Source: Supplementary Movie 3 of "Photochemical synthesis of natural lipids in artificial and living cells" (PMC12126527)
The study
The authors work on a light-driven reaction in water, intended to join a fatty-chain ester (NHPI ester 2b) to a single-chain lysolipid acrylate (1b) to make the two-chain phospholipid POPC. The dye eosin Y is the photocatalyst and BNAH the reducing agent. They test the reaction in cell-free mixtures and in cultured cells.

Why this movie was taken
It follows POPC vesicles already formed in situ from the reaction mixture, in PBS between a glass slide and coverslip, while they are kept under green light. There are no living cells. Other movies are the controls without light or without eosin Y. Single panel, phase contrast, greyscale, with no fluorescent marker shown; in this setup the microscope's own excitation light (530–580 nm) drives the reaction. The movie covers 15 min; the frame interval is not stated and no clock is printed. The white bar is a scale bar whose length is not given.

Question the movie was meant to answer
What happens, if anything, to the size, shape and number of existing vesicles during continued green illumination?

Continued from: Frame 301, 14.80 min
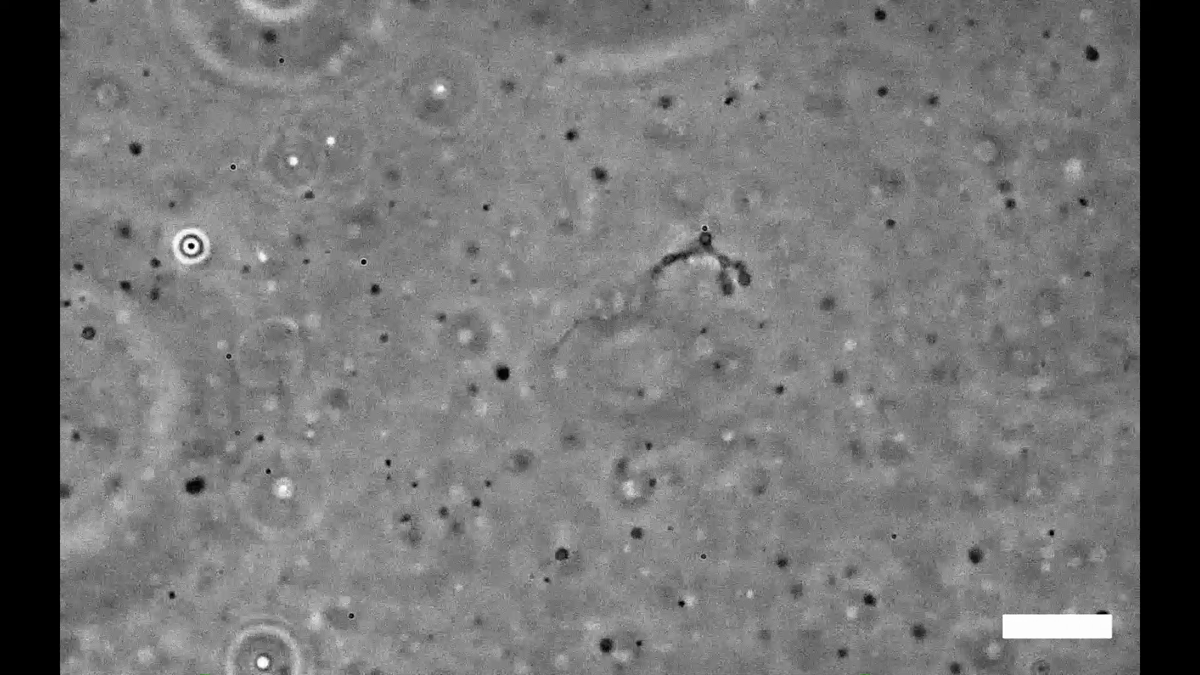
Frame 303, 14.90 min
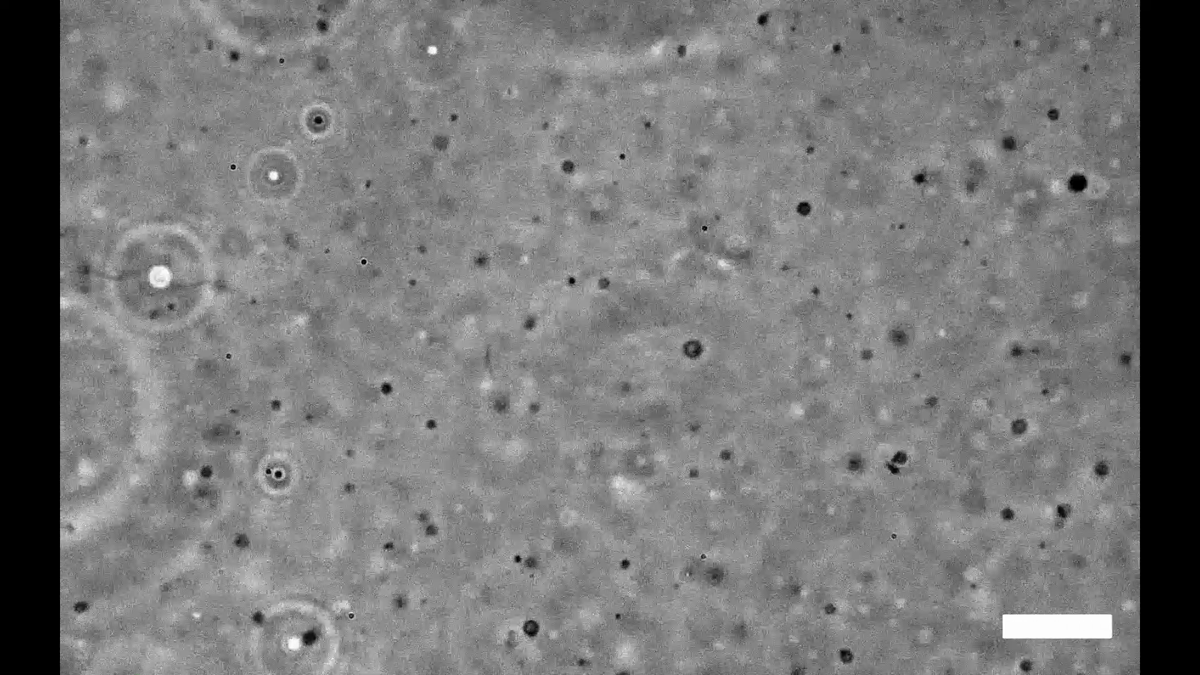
The branched vesicle can be followed for only part of this interval. At 14.85 min its arch is still visible and the thin thread still lies in line with its end, so the two may be joined or merely overlap. The fork beside the apex now looks like separate knobs, but links between them may be out of focus. By 14.90 min only faint bright traces mark the site; particles across the field change their ring patterns together, so a focus shift is likelier than collapse.

Thin, wavy threads again appear far from this network, one at 14.85 min and another crossing a ringed body at 14.90 min, with a short piece near where the first thread ended. Since such threads also lay apart from the network in earlier views, they form a separate population in this focal plane. If they are lipid tubes, tubulation is not confined to one vesicle, but they could be fibres, and their origin under light was not seen.

The round vesicle's probable outline becomes a smaller, diffuse ring, then disappears; with focus moving, this shows neither shrinkage nor rupture.

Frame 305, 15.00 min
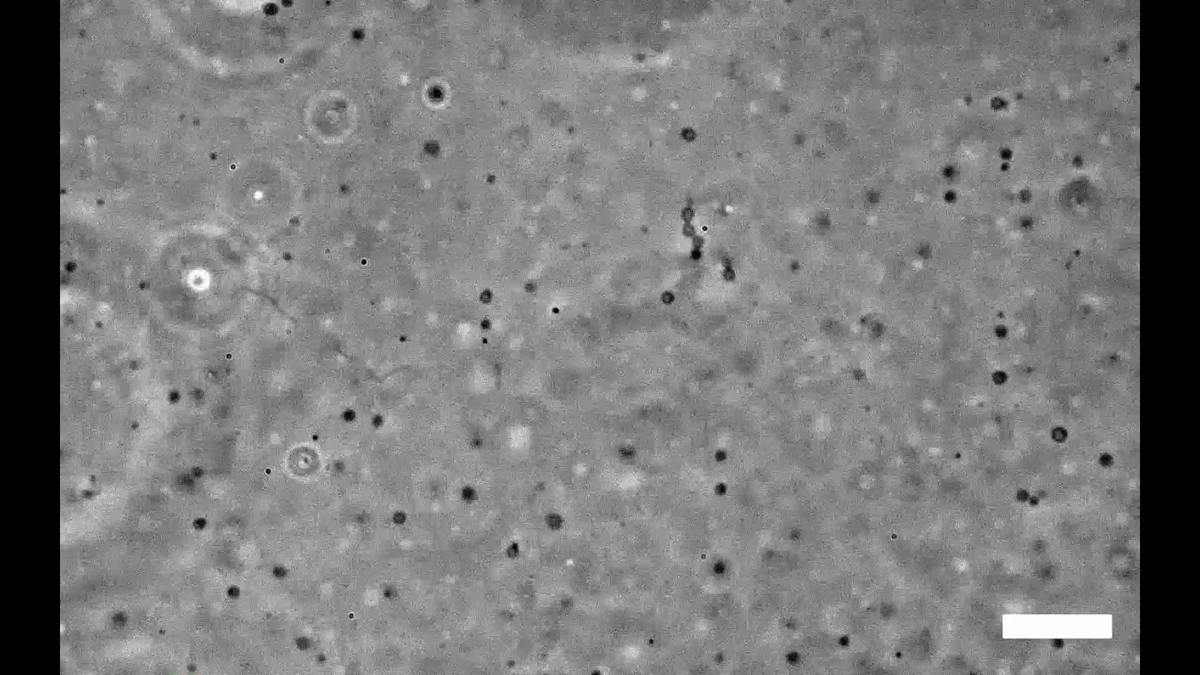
The branched vesicle ends the movie still tubular: it returns at 14.95 min as a hooked, beaded chain ending in a dense knob. By 15.00 min the chain is a short row of touching knobs with another piece beside it; a link between them may be out of focus, so division is not shown. The recurring beads suggest that bulges and necks form repeatedly in the tube, making pearling plausible again, though focus still contributes.

At 14.95 min thin, wavy threads lie roughly in line across most of the field, passing below the network without a visible join; only portions remain at 15.00 min. They may be one very long lipid tube or several, or a fibre. Their course past the network favours overlap over a true extension of its arch.

The round vesicle cannot be identified, so its final state is unknown; when last sharp, at 14.51 min, it was about 30% wider than at the start. Overall, one vesicle was remodelled from a fingered body to tubes without measurable gain, while the other enlarged steadily without tubulating. That enlargement is what insertion of new POPC would produce, but the source of the membrane is not seen, and division remains undemonstrated.

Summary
POPC bilayers enclose water, so a vesicle's shape depends on its membrane area relative to its volume. Under green light, eosin Y and BNAH should drive the joining of 2b to 1b, and new POPC entering a bilayer would enlarge it.

Two vesicles responded differently. The one that already had two fingers at 0.00 min traded membrane among its protrusions, with three knobs and a long finger at 4.24 min. Beneath these reversals its body slowly lost almost a third of its outline area to the fingers. Between 8.24 and 8.29 min, one three-second step, the rest of the body was drawn into the arms. It stayed a branched tubular network, with beaded parts visible to the end.

The round vesicle stayed slack and widened steadily: about 12% in diameter by 4.24 min, 26% by 10.07 min and 32% by 13.3 min, while its dense cap kept about the same area. Both vesicles were lost from view at 14.16 min through a focus shift, and the round one was intact at 14.51 min. No division was seen.

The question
The movie answers partly. Shape is clear: one vesicle went from fingers (0.00, 4.24 min) to a lasting tubular network (8.29 min onward). Size is clear for the round vesicle, whose projected area grew by about 60% by 10.07 min and 75% by 13.3 min, with a sharp rim in most views. Flattening against the glass could contribute, but would have to be nearly complete to explain all of it. The tubular vesicle shows no measurable gain: its projected area was similar before and after the switch, and its tube length then stayed level. Number is not answered: no division was resolved, and the count of in-focus dense bodies fluctuated without a sustained rise.

The companion movies help with cause. In the one kept without green light, the largest round vesicle widened by only about 4% in 20 min; in the other illuminated movie, two of three vesicles followed widened by about half or more. So few vesicles support light-dependent growth without proving it. The unlit movie also has lobed vesicles that keep changing shape, so fluctuation alone is not a sign of the reaction.

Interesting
First, the round vesicle enlarged while its cap stayed nearly constant, so a cap that empties into the membrane is not supported; lipid probably came from the surrounding mixture, which is a guess. I am sure of the enlargement of the outline. Labelling lipid in cap and membrane, in three dimensions, with and without light, would test its source.

Second, one vesicle grew while its neighbour tubulated. Perhaps they differ in water uptake, layer number or lipid asymmetry between leaflets. The divergence is clear, its cause a guess. An enclosed dye for volume, a membrane dye for area, and varied osmolarity would separate these.

Third, the body became tubes within three seconds after eight minutes of slow conversion. That is hard to reconcile with a spherical body, which would have had to lose more than half of the vesicle's water, so the body was probably a flattened core, as in starfish-shaped polymer vesicles (PMC10276845). The sudden switch suggests a threshold in area-to-volume ratio or preferred curvature. I am confident of the speed, less so of the threshold. Stopping the light before and after the switch, in many vesicles, would show whether it continues or reverses.

